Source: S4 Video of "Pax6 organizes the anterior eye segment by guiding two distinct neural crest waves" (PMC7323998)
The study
The authors image live zebrafish embryos to ask how cranial neural crest (NC) cells contribute to the developing eye, and whether pax6a/b genes matter for this. Cells are followed with digital scanned laser light sheet microscopy and tracking software.

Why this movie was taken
It shows an example of the tracking on raw images. No mutation or treatment is mentioned. White/grey signal is the sox10-driven EosFP reporter in NC cells; the caption says the membrane version (mem-tdEosFP), but the signal looks nuclear and the text describes tracking with the nuclear version (h2a-tdEosFP). Left: local maximum projection, dorsal view of the left eye, rostral to the right; the optic cup is outlined at the beginning and end. Green dots are nucleus centres. Coloured lines are pre-drawn trajectories of one lineage, colour-coded for time (apparently blue early, red late). Cyan arrows mark the tracked nucleus and any daughters; an asterisk marks the one shown at right. Right: view centred on that cell (circled, labelled 2°NC, the authors' name for one NC group). Every fourth time point of a 26 s series is shown (about 104 s per step). No clock or scale bar.

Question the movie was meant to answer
What path do the tracked NC cell and any descendants take relative to the optic cup, and where do they end up?

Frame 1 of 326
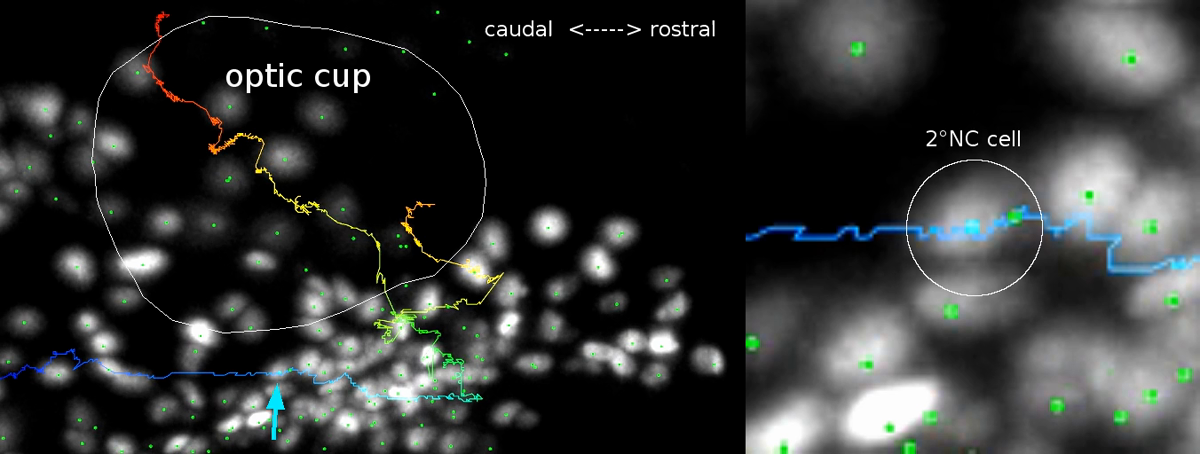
Cranial neural crest cells are migrating around the developing left eye. They arise at the border of the dorsal neural tube, become migratory, and in vertebrates generally move between brain, eye and surface ectoderm to supply periocular mesenchyme, including tissues of the front of the eye. The sox10-driven Eos reporter marks these cells. Its compact ovals without cell outlines fit the h2a nuclear version, so we see nuclei and not the protrusions or contacts that steer them. The optic cup, a neuroepithelial structure, appears as a mostly unlabelled region. The experiment follows one 2°NC cell and its descendants to learn how they travel around the cup and where they settle; pax6a/b matter to the wider study, but no perturbation is stated here.

Crest cells already crowd the medial, brain-facing margin of the cup, most densely toward its rostral end, while only scattered, mostly dimmer nuclei overlie the cup. The 2°NC cell lies in the medial stream as a single oval nucleus with no sign of mitosis. The pre-drawn track extends caudally behind it, so it has probably already come rostrally. Ahead, the track predicts further rostral travel, then branches reaching over the cup, implying a division still to come.

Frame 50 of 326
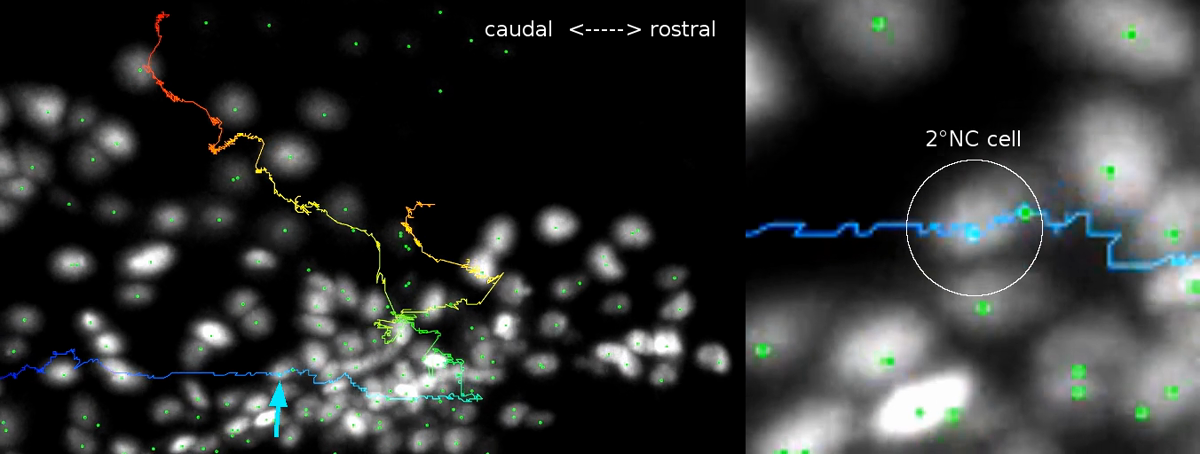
The crest stream and the nuclei over the cup edge rostrally together by only a small fraction of a nuclear diameter, so this step says little about migration. The 2°NC cell hardly moves and remains one oval nucleus with no sign of division. Nuclei over the caudal and middle cup and those in the medial stream shift by nearly the same small amount, and those at the rostral end go slightly farther. That is what embryo drift or a gentle stretch of the whole tissue would give.

The opening image is held almost until now, so the interval contains about one sampled step (about 104 s) of real time, and the small movement is not evidence that the cell has stalled. The dim neighbour just medial to it edges from slightly behind to slightly ahead, by about a quarter of a nuclear diameter. In other crest streams, cells advance unevenly as they make and break contacts, but a change this small could equally be a shift in the detected nuclear centre.

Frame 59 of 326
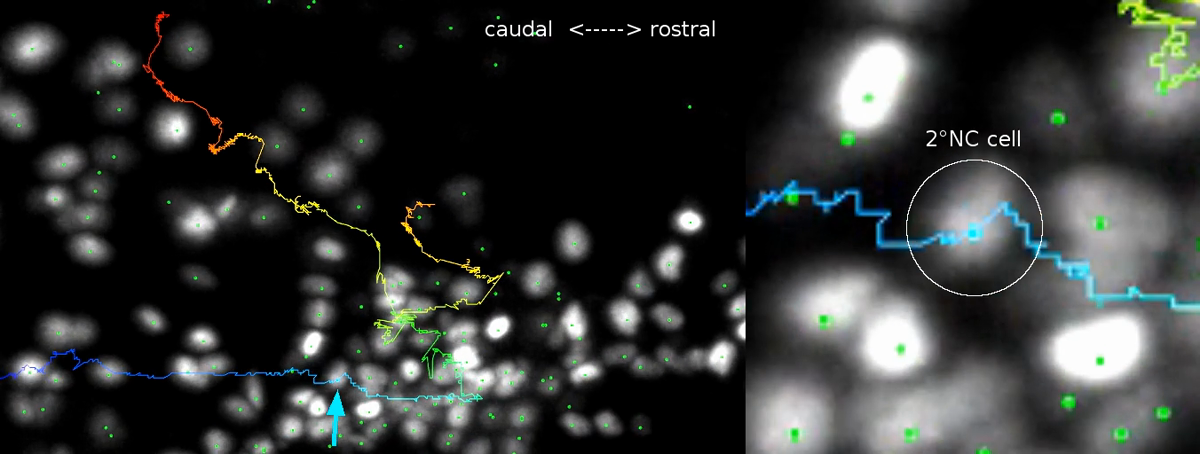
The 2°NC cell is carried rostrally along the brain-facing side of the cup with the tissue around it. It covers a little over two nuclear diameters in about 15 min and stays a single nucleus with no sign of mitosis. Nuclei over the cup, which are not in its stream, shift rostrally by about the same amount, so this travel is mostly or wholly shared movement: drift, growth of the head, or a flow of the whole tissue. The first step after the previous frame carries an unusually large share of it for every region at once, probably a brief displacement of the embryo or a longer gap in the series.

The crest does rearrange within this flow. A bright medial neighbour goes from just behind the 2°NC cell to clearly ahead, gaining about two nuclear diameters on it before the gap stops widening. Nuclei at the rostral front advance about half as far again as those over the cup, so the field is stretching toward the front, as expected if leading cells move into free space. This overtaking probably reflects active migration, perhaps with contact-dependent repulsion between crest cells as in other streams, but nuclei alone cannot show that.

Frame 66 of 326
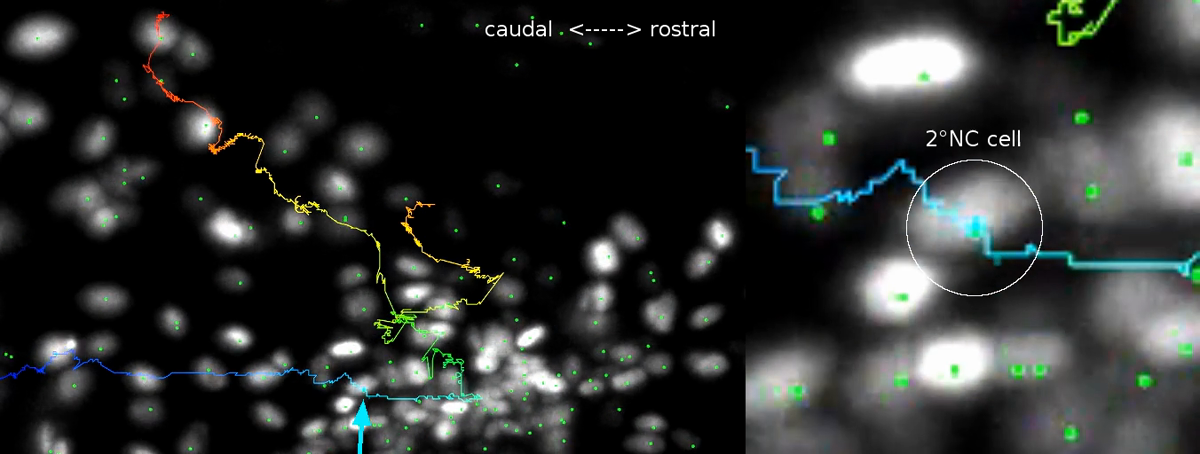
The 2°NC cell keeps advancing with its stream, by a little under one nuclear diameter in about 12 min. Its path bends slightly toward the brain before continuing rostrally, and it remains a single nucleus with no sign of mitosis. Several nuclei over the caudal cup shift rostrally by a similar amount, while others farther rostral over the cup barely move. Shared tissue movement or drift could therefore supply much of the displacement, but uniform drift cannot explain all of it.

The clearer sign of active migration is local rearrangement. Two medial neighbours behind the cell close on it, and a lateral neighbour also gains ground while its upright nucleus swings parallel to the stream. Migrating cells often align their nuclei with cytoskeletal tension or confinement, so this cell is probably elongating along its path or squeezing between neighbours.

Nuclei still crowd together ahead of the tracked cell, so the loosening noted earlier was at most local. Brightness changes between nuclei probably reflect changing projection depth, not reporter expression.

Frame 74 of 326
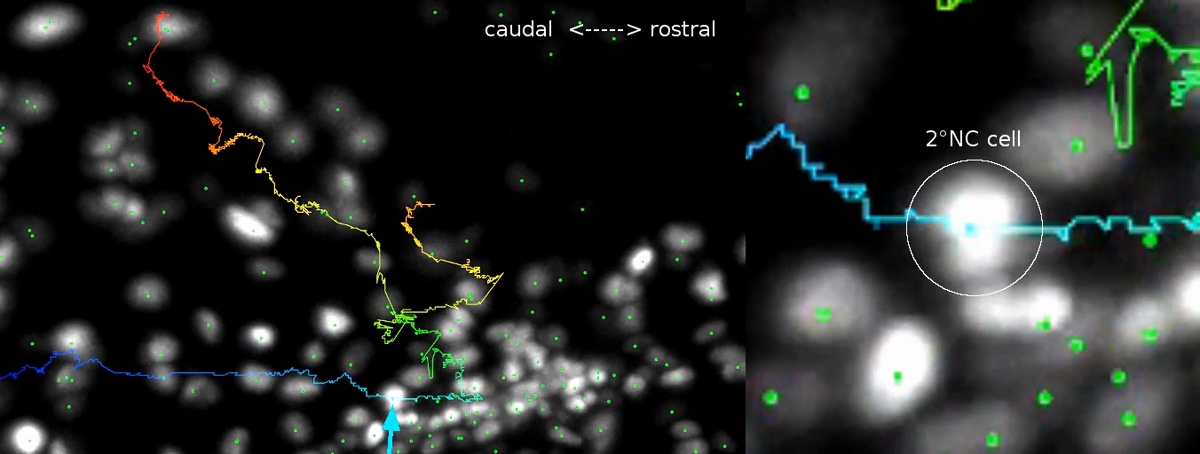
The 2°NC cell keeps moving rostrally along the brain-facing side of the cup, by about one nuclear diameter in some 14 min, now on a nearly straight course into the caudal edge of the crowded crest. Nuclei over the caudal cup shift forward by a similar amount, and a bright nucleus at the rostral front goes slightly farther, so shared tissue movement or drift still explains much of its progress.

The clearest local event is a close encounter. A bright caudal-medial neighbour catches up until the two nuclei form a two-lobed profile, which then resolves into one bright nucleus. Both nuclei were separate beforehand, so this is not mitosis; one probably passes above or below the other. The pair shares a single detected centre while overlapped, so the lineage's identity is less certain here.

Just medial, other nuclei change places and orientation, probably as crest cells squeeze past one another.

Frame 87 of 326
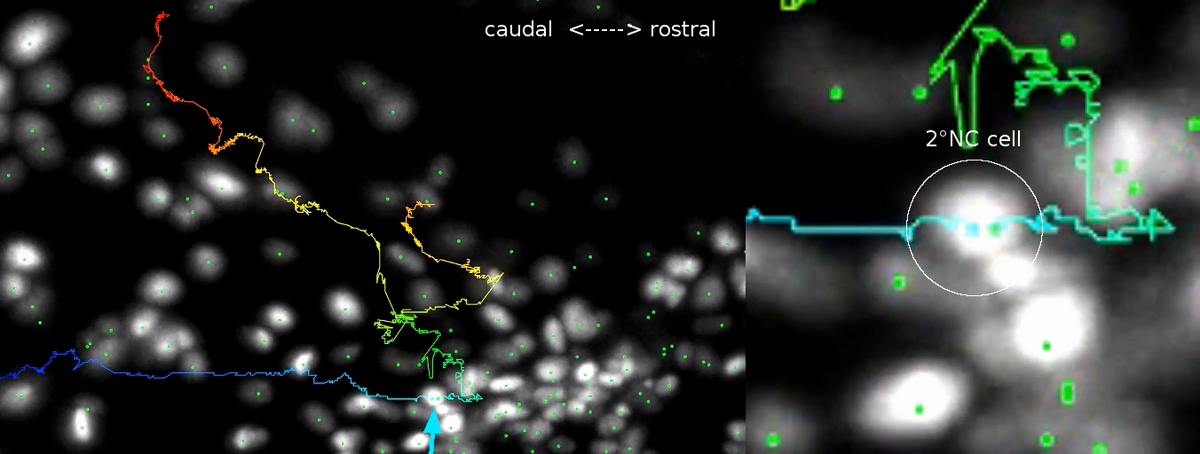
The 2°NC cell pushes on into the crowded crest beside the cup, covering about one and a half nuclear diameters rostrally in about 22 min. Two bright medial neighbours travel roughly in step with it, one ahead and one behind, so it is moving with its stream here. Nuclei over the cup gain only about half a diameter rostrally in the same time, so the stream is now sliding forward past the cup and uniform drift cannot supply its whole advance.

A bright elongated nucleus over the cup shifts laterally and caudally by nearly two nuclear diameters, while some nuclei nearer the stream go rostrally and laterally. Such divergence probably combines independent crest migration with movement of the tissue.

The close encounter continues. The marked nucleus elongates, then dims as a compact bright nucleus appears just rostral-medial; the marked position then brightens again, and a second detected centre joins it. Cells crossing at different depths would explain this. Division is not excluded by shape alone, but no clear metaphase plate or paired daughters appear and the track does not branch, so the uncertainty over identity remains.

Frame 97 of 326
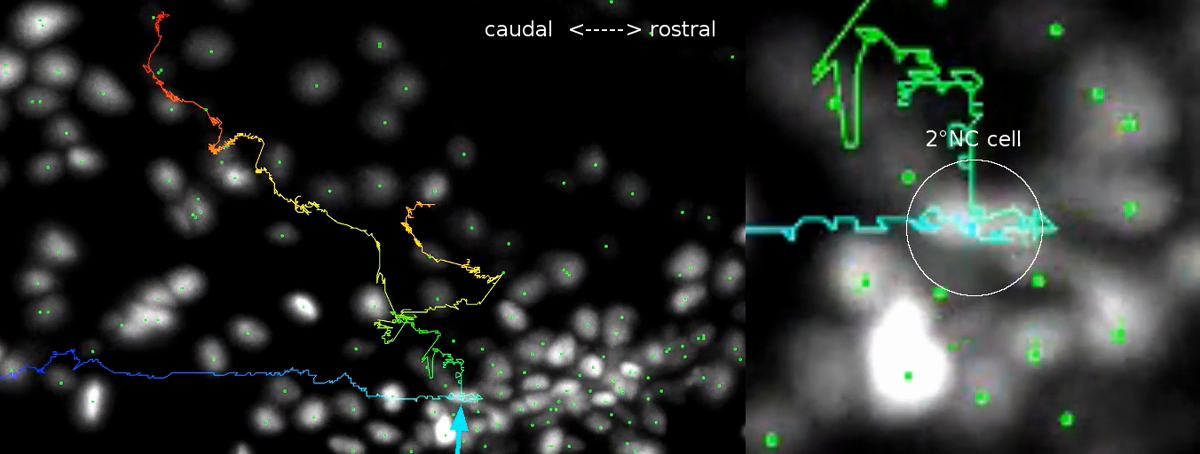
The 2°NC cell separates from its close companion and slips to a different depth in the crowded crest beside the cup, still moving rostrally by about one nuclear diameter in some 17 min. The bright companion elongates and draws ahead rostrally, leaving the marked nucleus behind, which supports the earlier reading of two cells passing each other. The marked nucleus then fades from bright and rounded to a faint, stretched profile, probably because it sinks away from the projected depth or is covered by neighbours; no mitotic figure appears. Detected centres sit off the tracked position as it fades, so identity remains insecure.

The caudal-medial neighbour keeps pace with it, while nuclei over the cup gain at most about half a diameter rostrally and shift laterally instead. The stream therefore still advances past the cup, and uniform drift is not the sole cause. The cell has now reached the tangled stretch where its track predicts a turn laterally over the cup, but it has not yet turned.

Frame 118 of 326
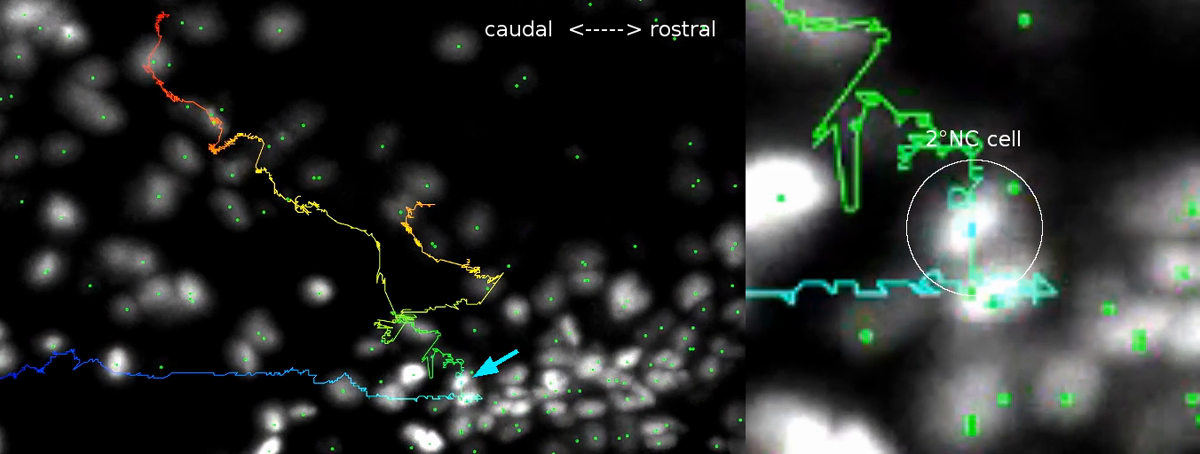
The 2°NC cell stops advancing rostrally and starts the predicted turn toward the cup. For about 30 min it gains only a fraction of a nuclear diameter; then, within some 5 min, the tracked position shifts laterally by a little under one nuclear diameter. Its faded nucleus first brightens and becomes compact, which supports the earlier reading of a depth change rather than cell loss.

The turn follows a collision: a separate caudal-medial neighbour closes in until the two nuclei abut, and afterward one nucleus lies lateral, carrying the track, and the other medial. Crest cells elsewhere repolarize away from such contacts, so contact repulsion may have redirected this cell, though cues from the cup are equally possible. The rounding, narrowing and later pair could resemble mitosis, but the neighbour existed beforehand and the track does not branch. A swap of identity during contact remains possible.

A bright medial nucleus falls back caudally by about a nuclear diameter, so the stop does not reflect a uniform halt of the stream.

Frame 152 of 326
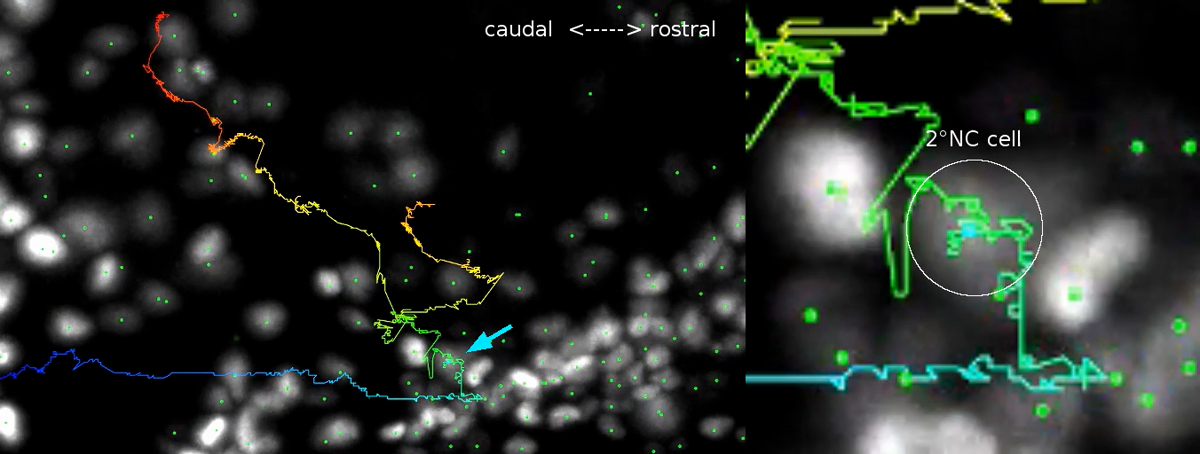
The 2°NC cell leaves the main rostral route and edges laterally toward the cup, then almost halts. Over about an hour it gains roughly one nuclear diameter, most of it in the first half; afterward it hovers with small back-and-forth steps and a slight caudal shift. This slow, wandering advance suggests weak or changing polarity, perhaps as the cell explores the cup margin or is held by neighbours.

Its nucleus quickly fades to a diffuse, faint profile and stays that way. It has probably moved deeper, possibly into the space between brain and cup, but this projection cannot establish that. No mitotic figure or paired daughters appear and the track stays single, though the weak signal makes identity less secure.

A bright caudal neighbour edges rostrally, then stretches along the mediolateral axis before becoming rounder and moving laterally. It too is probably turning toward the cup, while other crest nuclei keep rearranging in the crowded medial stream. The turn may therefore reflect a shared local cue, not only the earlier collision.

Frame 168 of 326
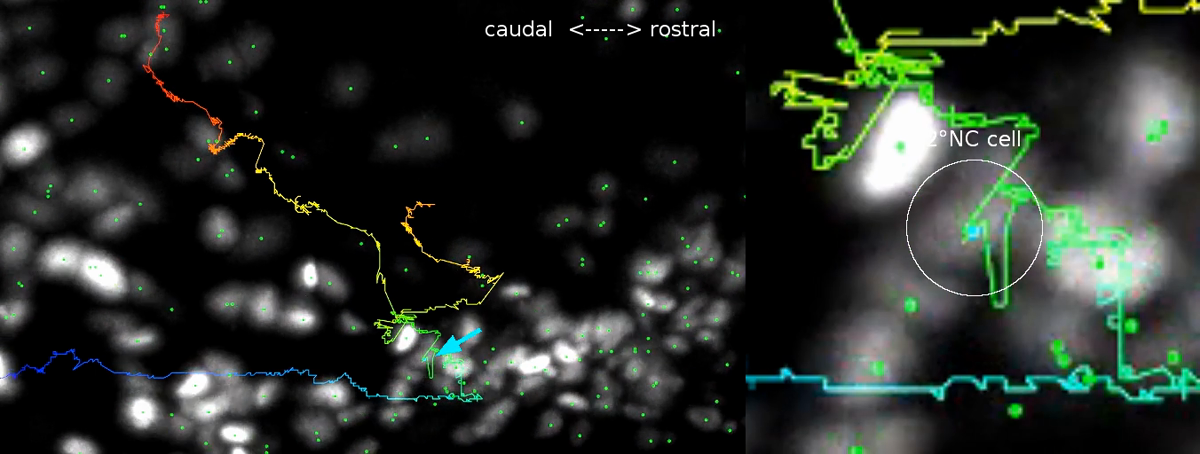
The 2°NC cell reverses along the cup margin, its marked position moving caudally about one nuclear diameter in some 28 min, after first edging slightly laterally. Its nucleus remains a diffuse glow with no mitotic figure, so it is probably still deep. Late in the interval the track jumps medially and returns within minutes. A separate detected centre lies near the tip of that spike, so this is more likely a brief misassignment than real migration, and identity remains weakly supported.

The clearer movement is in its neighbours. A bright nucleus from the medial stream moves laterally, stretches strongly and enters the spot the cell has just left, then dims and rounds. A rostral neighbour also moves laterally, while the bright caudal-lateral one elongates and swings its axis as it edges toward the cup. Several crest cells leaving the stream here strengthens the case for a shared local cue or opening, although crowding from behind could also push them outward.

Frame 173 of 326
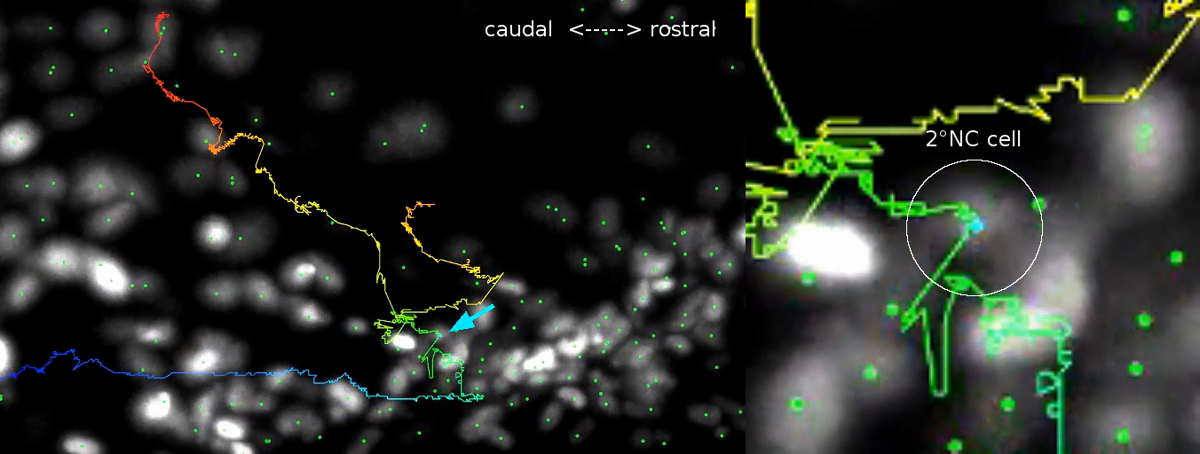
The 2°NC cell probably stays nearly still at the cup margin; the one large displacement of its track is better explained as a relinking than as migration. For about 5 min the marked position barely changes. Within the next sampled step it shifts laterally and rostrally by roughly one nuclear diameter along a straight segment, then pauses again. Only a diffuse glow lies at either position, and a separate detected centre remains near the old one. A fast lurch is possible, but the track may have moved to another deep nucleus, so lineage identity weakens further. There is no mitotic figure or branching at the mark.

The clearest cellular change is in the bright caudal-lateral neighbour. Its elongated nucleus swings from mediolateral to nearly rostrocaudal, mostly within about 5 min, while its centre hardly moves. This may be cell reorientation under changing tension or contacts. A compact, intensely bright bar turning in place could also be a metaphase plate, but no daughter chromosome sets separate here.

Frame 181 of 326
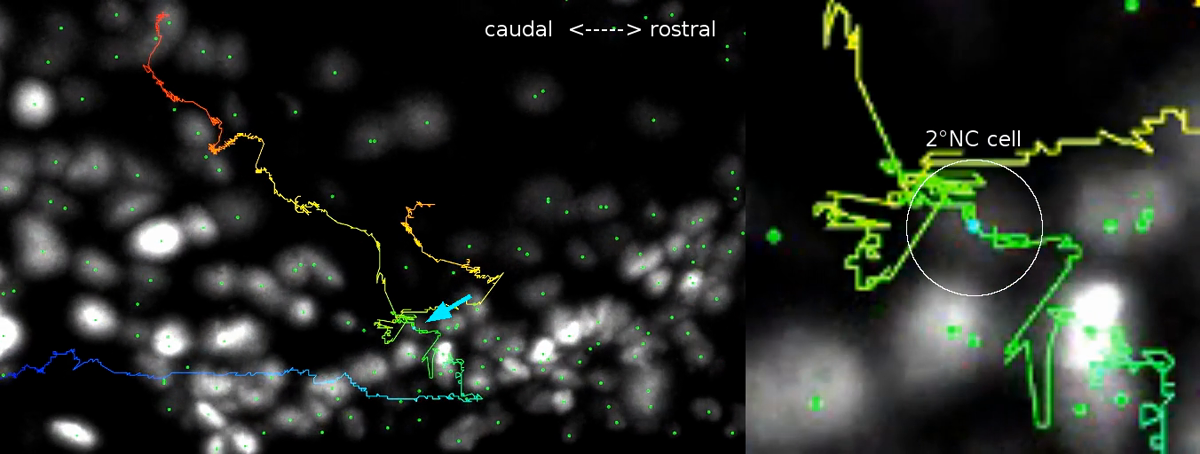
The 2°NC cell's marked position now shifts back caudally by about one nuclear diameter, but this is weak evidence that the cell itself migrates. For some 7 min the mark stays put. It then covers most of the distance in one sampled step and edges slightly farther caudally and laterally. Only faint signal lies under the new position, so the mark may again have been relinked between deep nuclei. Neither paired daughters nor branching appear.

The bright caudal-lateral neighbour clearly turns back: its nucleus rotates toward the mediolateral axis and moves medially and caudally by about one nuclear diameter within about 7 min, then fades among dimmer nuclei, probably as it sinks. This travel without resolved daughter sets weakens the metaphase reading. The cup margin is therefore not a one-way exit.

Just rostral-medial of the mark, another nucleus brightens and stretches mediolaterally, probably rising into the projected depth. A bright nucleus over the caudal cup moves rostrally and laterally by more than two diameters, so uniform drift cannot explain these opposed movements.

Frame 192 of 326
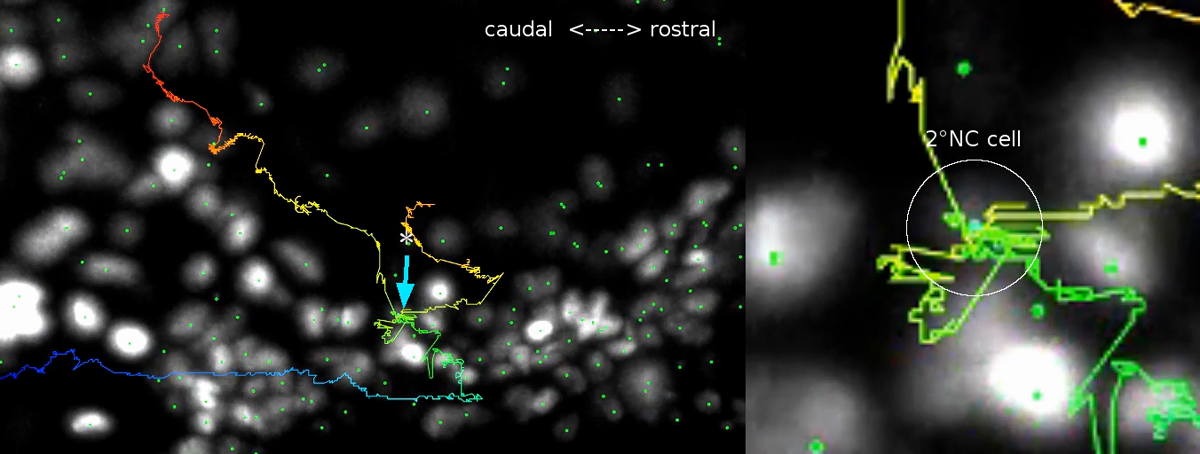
The 2°NC cell's marked position settles at the cup margin, where the two branches of its track diverge. It moves caudally and laterally by just under one nuclear diameter, mostly in the first 7 min, then hovers for about 12 min. Cells often slow and round before dividing, but very little signal lies under the mark and no mitotic figure or paired daughters appear, so division is not shown here. The asterisk now present only identifies the displayed cell.

The clearest behaviour is in its neighbours. A bright nucleus appears rostrally, probably rising from another depth, lengthens, then rounds up and moves laterally toward the cup while a dimmer nucleus remains behind. That dim nucleus was there beforehand, so two crest cells passing each other is likelier than division. Medially, a bright nucleus stretches mediolaterally, shortens, then probably slips caudally by nearly a nuclear diameter within about 4 min. Crest cells here are still changing places in different directions, rather than moving out together.

